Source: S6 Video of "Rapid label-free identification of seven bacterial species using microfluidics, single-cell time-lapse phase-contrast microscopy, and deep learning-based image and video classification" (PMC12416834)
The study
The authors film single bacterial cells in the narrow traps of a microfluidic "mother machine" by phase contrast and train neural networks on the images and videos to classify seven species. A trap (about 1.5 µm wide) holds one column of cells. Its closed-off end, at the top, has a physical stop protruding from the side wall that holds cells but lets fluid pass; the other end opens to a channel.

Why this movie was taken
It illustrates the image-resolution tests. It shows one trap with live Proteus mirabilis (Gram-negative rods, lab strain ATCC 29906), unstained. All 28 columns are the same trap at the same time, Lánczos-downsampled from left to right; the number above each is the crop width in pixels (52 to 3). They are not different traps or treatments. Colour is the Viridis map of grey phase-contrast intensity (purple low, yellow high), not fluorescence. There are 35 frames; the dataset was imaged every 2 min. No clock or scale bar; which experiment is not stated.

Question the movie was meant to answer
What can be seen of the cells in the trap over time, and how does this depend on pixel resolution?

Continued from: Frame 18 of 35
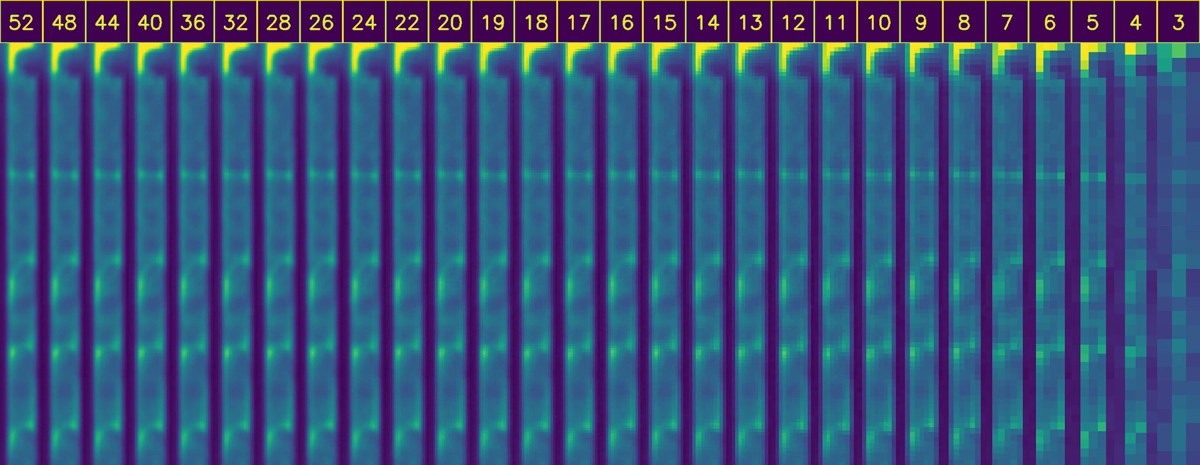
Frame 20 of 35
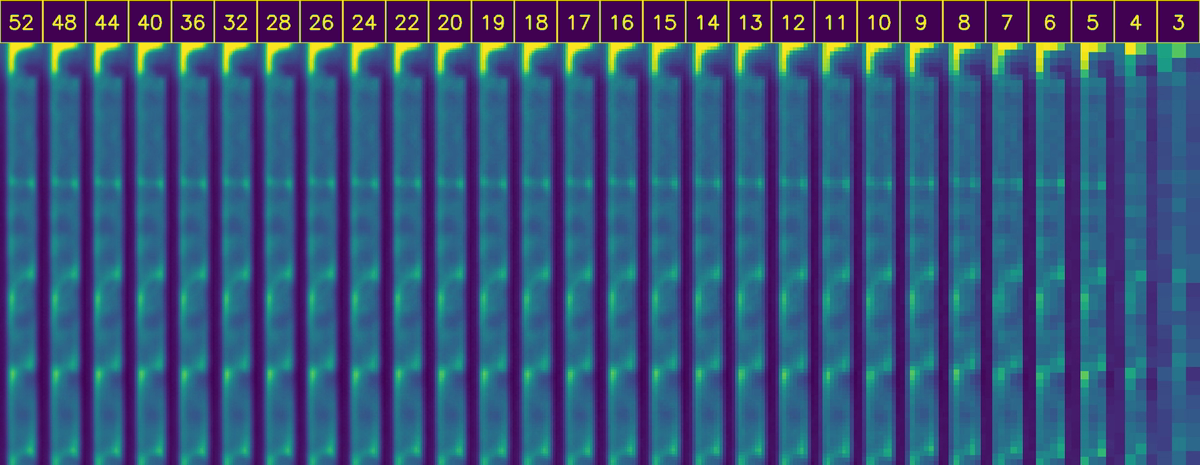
The middle cell is still remodelling its division site into two poles. Its septal band has tilted more in each interval, and the bright notches now sit further apart along opposite walls, with a dense patch of cytoplasm tucked beneath the higher one. This steady trend favours new poles rounding and slipping past each other, although cytoplasmic separation remains unproven.

The column keeps elongating, with displacement building up from the innermost septum to the lower junction. Both inner cells gain roughly 7% over 4 min, so the middle cell's shortfall at frame 18 was not a lasting slowdown.

In the innermost cell, one notch has dimmed slightly while the other and the band between them hold. The septum therefore shows no sign of deepening in this interval; the imbalance could come from the cell sitting closer to one wall. It is visible down to 5 pixels wide, so even coarse copies keep this left–right difference once a septum is strong.

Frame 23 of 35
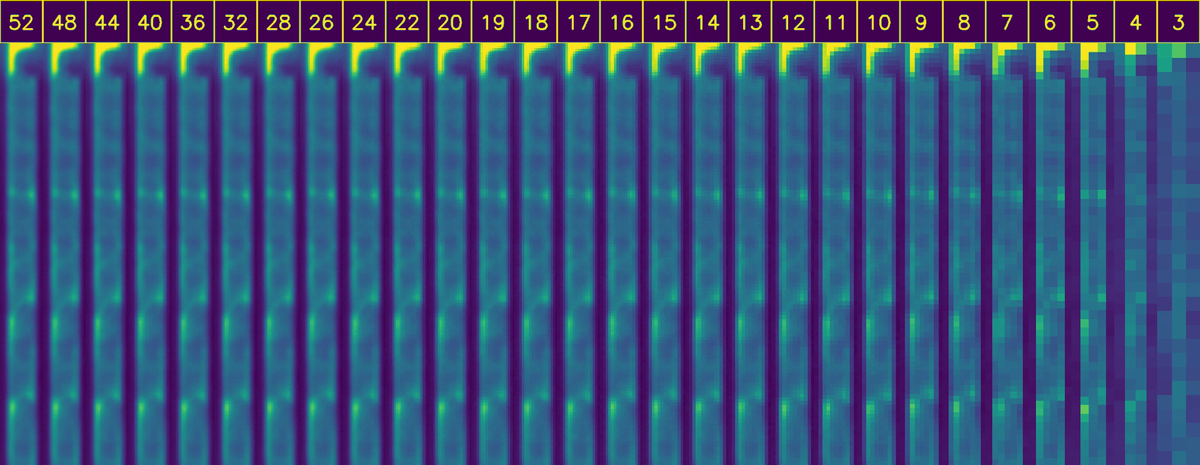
The middle cell's division site now looks much like the old junction between separate cells. Its band keeps tilting, though more slowly, and the line between its two notches loses well over half of its contrast, leaving paired wedges of medium at staggered heights along opposite walls. Two rounded poles overlapping obliquely would produce this, so the daughters have probably separated or nearly so, although they stay in contact and the film cannot show the seal. The innermost septum stays nearly level, its furrow still uneven and its band slightly fainter.

All the cells still in view keep elongating, and cell length alone now supports a growth rate. The innermost cell's outer half, from septal band to upper junction, and the middle cell's inner half lengthen by about 12% and 10% over three frames. Sliding of the column cannot produce that, so it restores the estimate I doubted at frame 15: doubling in about 40 min, if frames are 2 min apart.

The dark patches in the innermost cell's outer half persist and spread apart as it lengthens. Moving with the cytoplasm suits ribosome-rich zones between segregating nucleoids, though this remains a guess. The lower junction has left the view.

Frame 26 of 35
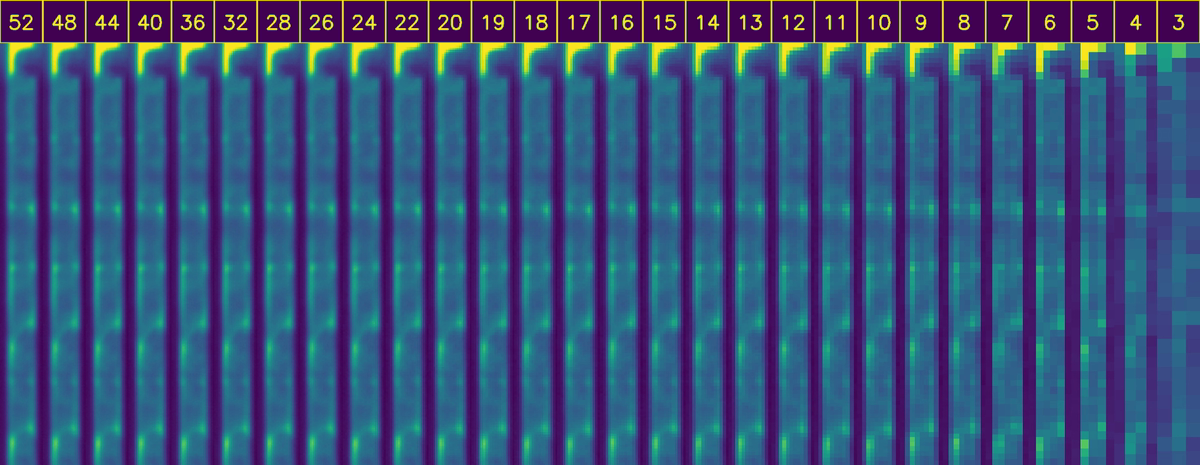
The daughter compartments are probably starting another round of septation. A pair of notches, barely visible one frame after the previous note and clearer in each frame since, now joins into a faint band midway along the innermost cell's outer half. A weaker pair has appeared at the centre of the middle cell's inner half, and another very faint one in the compartment against the stop. A new mid-compartment site suggests that the parent septa have already divided the cytoplasm, each half placing its own FtsZ ring, although phase contrast cannot show that seal.

The innermost septum's two notches stay unequal and the band between them is a little fainter, so its uneven furrow has not evened out. Growth continues: the half against the stop lengthens by about 13% and the outer half by about 10%.

The clearest new site lies beside the central dark patch of its compartment, close to where a gap between segregated nucleoids would be expected. In *E. coli*, ribosomes separate strongly from nucleoids (PMC4488752), so the guess that these patches are ribosome-rich gaps survives, though no DNA is labelled here. The site remains visible at 5 pixels wide, helped by pixel alignment; the weaker pair is marginal in the coarse copies.

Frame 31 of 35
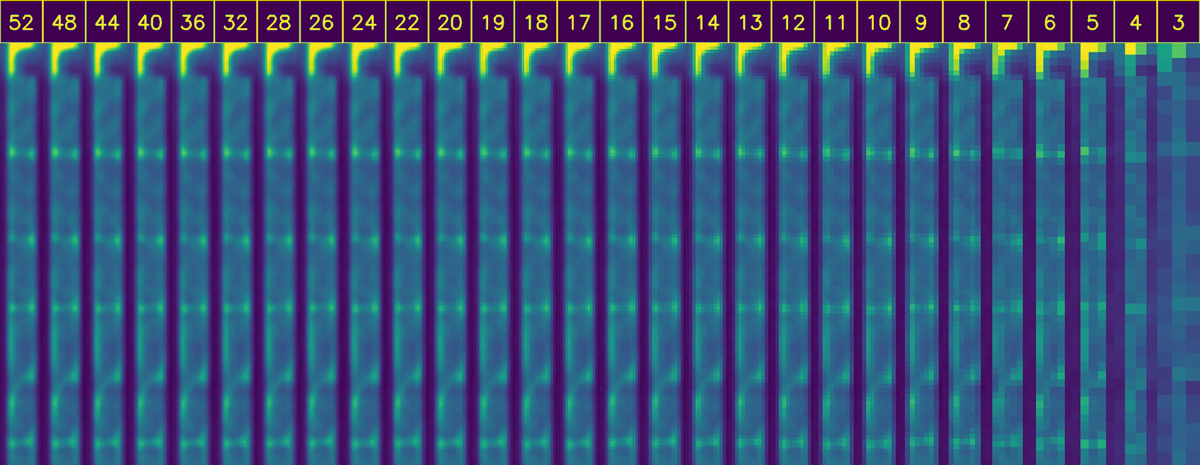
All the compartments still in view are now septating again, so the second round suggested at frame 26 looks real. The innermost cell's outer half leads: its faint band sharpens within two or three frames, then dims somewhat. The middle cell's inner half follows, and the compartment against the stop comes last by about a frame, its doubtful mark becoming the strongest wall-to-wall band. In the innermost cell's two halves the first faint notches came within a frame or two of each other, but a continuous band spanned the half against the stop about three frames later. Separate division timing would explain this and supports, without proving, that the parent septum has sealed.

Each new band sits near its compartment's centre, as FtsZ-guided placement would predict. The innermost cell's two halves lengthen by roughly 24% and 18% over five frames, so septation is not visibly slowing growth; at 2 min per frame, doubling takes about 35–40 min.

The older innermost septum weakens and tilts for two frames, then recovers most of both, so that change was temporary. It is now fainter than the new band beside the stop, so brightness does not rank septa by age; at 5 pixels wide, too, the new band stands out more.

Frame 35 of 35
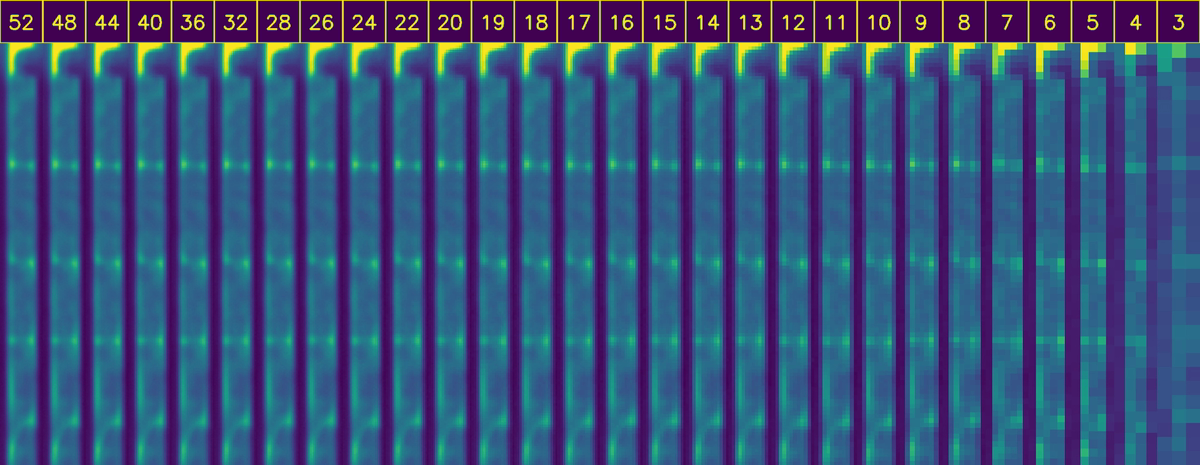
The column keeps elongating steadily while the second-round septa mature. From the stop to the upper junction it lengthens by about 15% over four frames. If frames are 2 min apart, that means doubling in about 40 min, within the earlier estimates. Both halves of the innermost cell gain length while their septal bands stay near mid-compartment, so wall synthesis along the flanks continues during septation.

The older innermost septum tilts slightly further, its two notches a little offset along opposite walls, in the opposite sense to the middle cell's. Its band has not faded over these frames, so it is far from the steep, broken line that the middle cell's site became; it may be entering the same route, with new poles rounding and packing obliquely in the narrow trap. The younger bands on either side stay nearly level; the one beside the stop brightens briefly, then settles. Tilt may therefore mark septum age better than brightness does. No gap opens, and full separation remains unproven. The middle cell's new band has left the view.

At 3 pixels wide, some division sites survive as faint rows stepping outward, though pole shape does not.

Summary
*Proteus mirabilis* rods probably grow by inserting wall along their flanks, and FtsZ-guided septal synthesis then divides them at mid-cell. In this trap the stop blocks one direction, so growth pushes the column out toward the channel. Times assume 2 min per frame.

Three rods fill the trap at 0 min, the middle one already carrying faint mid-cell notches. By 8 min (frame 5) a band joins them. By 16 min (frame 9) all three cells show division sites, and by 22–24 min (frames 12–13) the innermost cell has its own band. The middle septum is level at first, tilts clearly between 30 and 38 min (frames 16–20), and by 44 min (frame 23) the line between its notches has nearly faded, so it resembles the old junction between separate cells, probably as new poles round and overlap. A second round of septa appears midway along the daughter compartments from about 46–50 min (frames 24–26) and is clear by 60–68 min.

From the stop to the upper junction, the innermost lineage lengthens nearly threefold in 68 min, a doubling time of about 43 min. Growth is not perfectly even: the middle cell hardly lengthens over frames 7–9, and the column slips back slightly at frame 14 while the trap stays still. Outer cells leave the view. No gap ever opens between daughters, so full separation is unproven.

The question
The movie answers this clearly by eye for cell features, but only partly overall. In fine copies, growth, pole shape, septa and cytoplasmic texture can be followed (frames 1, 5, 20, 35). The stronger young notches survive to about 6–5 pixels wide, depending on alignment, and the weakest are marginal in all coarse copies. Pole shape and tilt reduce to offset blocks by 6–5 pixels, where stronger septa and junctions still show (frames 13, 20). At 4, weak sites vanish and strong ones flicker with pixel alignment (frames 4–9, 12–13). At 3, the cell–medium boundary (frames 1–5) and some sites survive as stepping rows (frame 35). One trap of one species cannot show which resolution allows species classification.

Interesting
1. The innermost cell's two halves showed second-round notches within a frame or two of each other, but a band spanned the half against the stop about three frames later, and that band ended brightest. This could reflect pole age, nutrient access or chance. I am fairly sure of the delay in this pair, not its cause. Many lineages with labelled FtsZ, at varied trap depths and medium flow, would test it.

2. Septa began level and tilted later, strongly in the middle cell and only slightly in the innermost by the end, while younger bands stayed nearly level. In the middle cell the centre of the band faded as it tilted. The paper's *E. coli* movie also shows level bands becoming oblique. Tilt may report pole rounding after the cytoplasm seals. I am fairly sure of the sequence in the middle cell, and unsure of the mechanism. Membrane dye, photobleaching of cytoplasmic GFP across the septum, and traps of different widths would test it.

3. Regularly spaced dark patches moved with the innermost cell's outer half and spread apart as it grew (frames 18–23). The new septum formed beside the central one, about where a ribosome-rich gap between nucleoids would be expected; in *E. coli*, nucleoids have a lower refractive index than the surrounding cytoplasm (PMC11205073). My confidence is low to moderate. DNA stain with a ribosomal fusion, plus a focus series to exclude optical fringes, would test it.

